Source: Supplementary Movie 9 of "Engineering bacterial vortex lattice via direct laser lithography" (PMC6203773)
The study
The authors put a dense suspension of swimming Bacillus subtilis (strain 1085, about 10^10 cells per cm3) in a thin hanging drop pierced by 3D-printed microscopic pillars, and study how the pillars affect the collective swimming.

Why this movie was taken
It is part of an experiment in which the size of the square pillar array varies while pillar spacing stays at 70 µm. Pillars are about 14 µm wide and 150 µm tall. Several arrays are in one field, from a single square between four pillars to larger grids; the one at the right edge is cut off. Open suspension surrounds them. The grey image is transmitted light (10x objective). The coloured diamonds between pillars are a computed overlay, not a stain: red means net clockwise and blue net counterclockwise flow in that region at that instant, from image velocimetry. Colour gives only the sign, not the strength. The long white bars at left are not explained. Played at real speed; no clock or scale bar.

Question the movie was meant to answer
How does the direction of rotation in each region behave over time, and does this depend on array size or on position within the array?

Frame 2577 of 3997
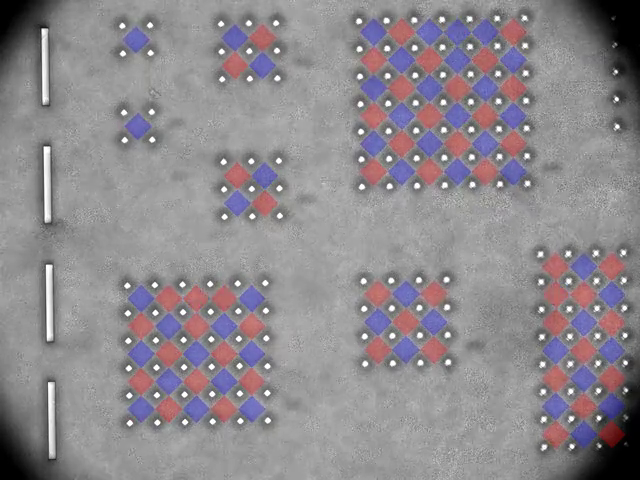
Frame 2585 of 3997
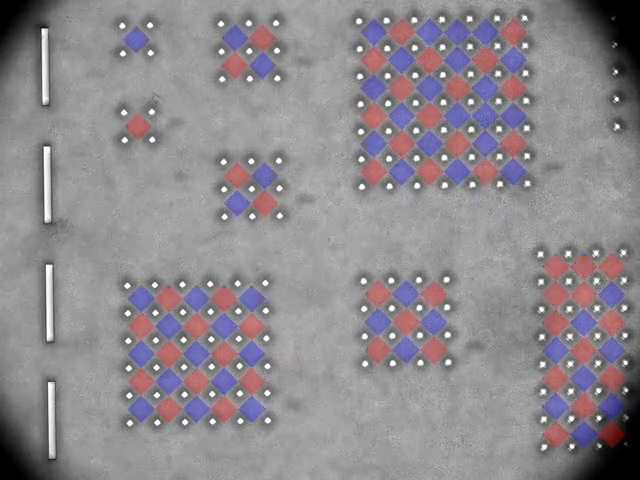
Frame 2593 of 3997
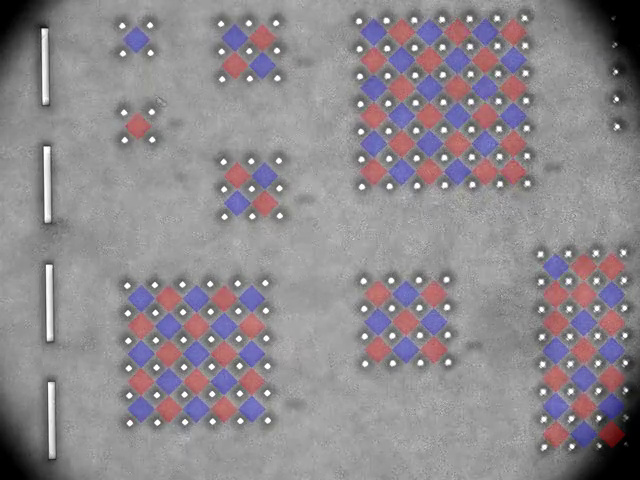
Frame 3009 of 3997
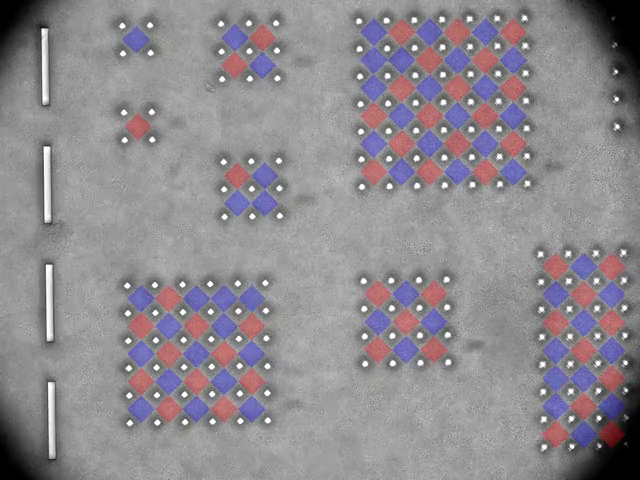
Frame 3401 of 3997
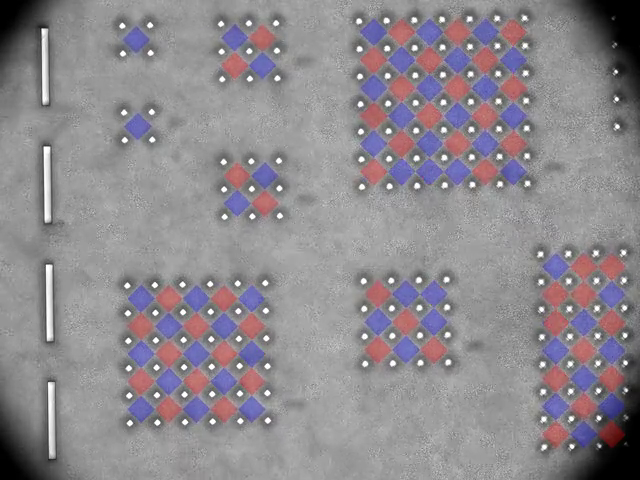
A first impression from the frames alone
Corner domains grow and shrink as if only the number of like-turning neighbour pairs mattered. Seen: two edge vortices beside the corner slipped (2577–2585), then the corner between them reversed (2593). A later domain of corner plus two edges lasted much longer, and the interior vortex behind it joined and left twice, for about 70 and about 50 frames (notes 17 and 18). Inference: call every like-turning neighbour pair a broken bond. Two misfit edges alone break six bonds, and reversing the corner between them lowers this to four, which matches 2593. The three-vortex domain and the four-vortex domain that includes the interior vortex both break exactly four. Adding or losing that interior vortex therefore costs nothing, which would explain why it wandered in and out although interior vortices are normally the most persistent. The 5×5 trio at 3801 (two edges plus interior, corner unreversed) breaks six, so it is a useful counterexample or a short-lived intermediate. A simple magnet-like rule may govern even this active fluid, but a shared outside disturbance could also produce clustered flips.

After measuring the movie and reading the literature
Neighbour agreement sets how bacterial vortices flip
In a grid of bacterial whirlpools, how readily one reverses depends mainly on how many neighbours turn the same way, under roughly one rule for corner and interior whirlpools (31 of 38 comparisons), but weak or recently reversed whirlpools flip more than that rule allows.

Dense Bacillus subtilis between pillars forms a checkerboard of vortices turning in opposite directions. The first reader saw reversed patches grow and shrink at a corner and proposed that only the number of like-turning neighbour pairs matters.

That strict claim fails. With nothing to gain or lose, interior vortices leave the majority pattern at 0.077 per seven frames but return at 0.282, a gap a matched sign-only simulation does not produce. Recently reversed vortices reverse again too often (20 flips against 5.8 expected at four bonds). Equal-cost patches are not equally common, and two reversed edges beside an unreversed corner occur 21 times against about 2 predicted.

The events themselves are mostly real: edges at 2577 and 2584, corner at 2591, but that trio lasted one sample, and the interior's second visit (3480-3522) broke five bonds, not four. Raw-movie flow gives the same sign as the overlay in 94% of cases.

As an approximation the idea works. Flip chance rises from 0.007 when a flip adds four like-turning pairs to 0.53 when it removes four. Bond change predicts flips better than neighbour count in 3 of 3 movies. Corner and interior vortices match at equal bond change in 31 of 38 array comparisons; in all 7 failures corners flipped less, so the match is rough. Edges join the curve only by interpolation, and isolated vortices lie below it.

For an interior vortex behind a reversed trio, joining (42/319) and leaving (41/195) are similar, with an uncertain bias to return; Movie 4 leans the other way.

A plausible reading is that each vortex has strength as well as direction. In the first 298 frames, vortices weakened before flipping against their neighbours' preference (4 of 4 positive bond costs), but not otherwise (0 of 3). Strength does not explain all the memory, since young vortices still flip more at similar strength. The paper's own noisy angle equations, fitted here, give the collapse and part of the memory. Mechanism is inferred. Outside flow was not measured, so shared disturbance remains possible for the two-edge states.

The paper's model implies a neighbour-direction effect, but its figures, including Supplementary Figs 10-13, plot persistence by neighbour number only. What remains new is the state-resolved measurement and its departures: a new case of a known kind. Recalled Ising-like theory for vortex lattices could not be checked.

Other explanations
1. Shared outside disturbance. Against: same-step flips of adjacent pairs 366 vs simulated mean 443 (352-526), diagonal pairs 209 vs 142-244, though that simulation misfits overall order. For: excess two-edge states (21 vs 2), and settled vortices flip more soon after a neighbour flips (0.023 vs 0.003 at D=+4). The surrounding flow was not measured, so this is not excluded; about 20% as the main cause of clusters.
2. Position or neighbour count alone. Against: much worse prediction in 3 of 3 movies. For a small extra effect: all 7 failed comparisons have corners flipping less. About 5% as main cause.
3. Fixed site preference or longer-range order. For: majority/minority and diagonal neighbours add prediction beyond D. A contributor; does not replace D.
4. Overlay artefact. Against: bimodal colours, 94% agreement with raw flow. About 2%.
5. Site or slow time differences mimic memory. Only partly: 20 vs 5.8 at D=+4, 56 vs 27 at D=+3, 133 vs 77 at D=+2, 93 vs 74 at D=+1, but 180 vs 171 at D=0.

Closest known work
PMC6203773 (source, opened) is the nearest: same data, antiferromagnetic coupled-spin model, persistence by neighbour count. Left as new: flip rate conditioned on neighbours' current directions, approximate corner/interior match, and measured departures (memory, majority bias, excess two-edge states).
PMC11929451 (opened at matched passages): reversals of single confined vortices; no lattice rule in those passages.
PMC8463610 (opened at matched passages): simulated vortex crystals; cites obstacle-array work.
PMC4869837 (Wioland 2016): could not be opened; coupled-chamber vortex lattices, a likely conceptual ancestor.
Recalled, not found by search: Reinken et al. 2020 (cited in PMC8463610) and a later Ising-like critical-behaviour paper on obstacle vortex lattices; not checked, and they could reduce the novelty further.

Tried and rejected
- 'Exactly one curve for all sites': narrowed, 31 of 38 with all 7 failures in one direction; edges only by interpolation.
- Sign-only rule as full explanation: rejected.
- Vortex strength as full cause of the memory: rejected at fixed strength.
- Detailed balance from equal forward/back counts (255 vs 256 at D=+1/-1): not used; quick returns make them nearly equal anyway.
- Strict trio to four-vortex transitions with undisturbed surroundings: 0 either way (30 and 8 samples); loosened and pooled.
- Single isolated vortices on the same curve: no, 0.089 vs 0.14-0.15.
- 50 um corners in Movie 4: 3, 5 and 4 flips; not interpreted, and the one 50 um comparison failed.
- Limits: every 7th frame (4th in Movie 4), so brief flickers are missed; outside flow not measured.

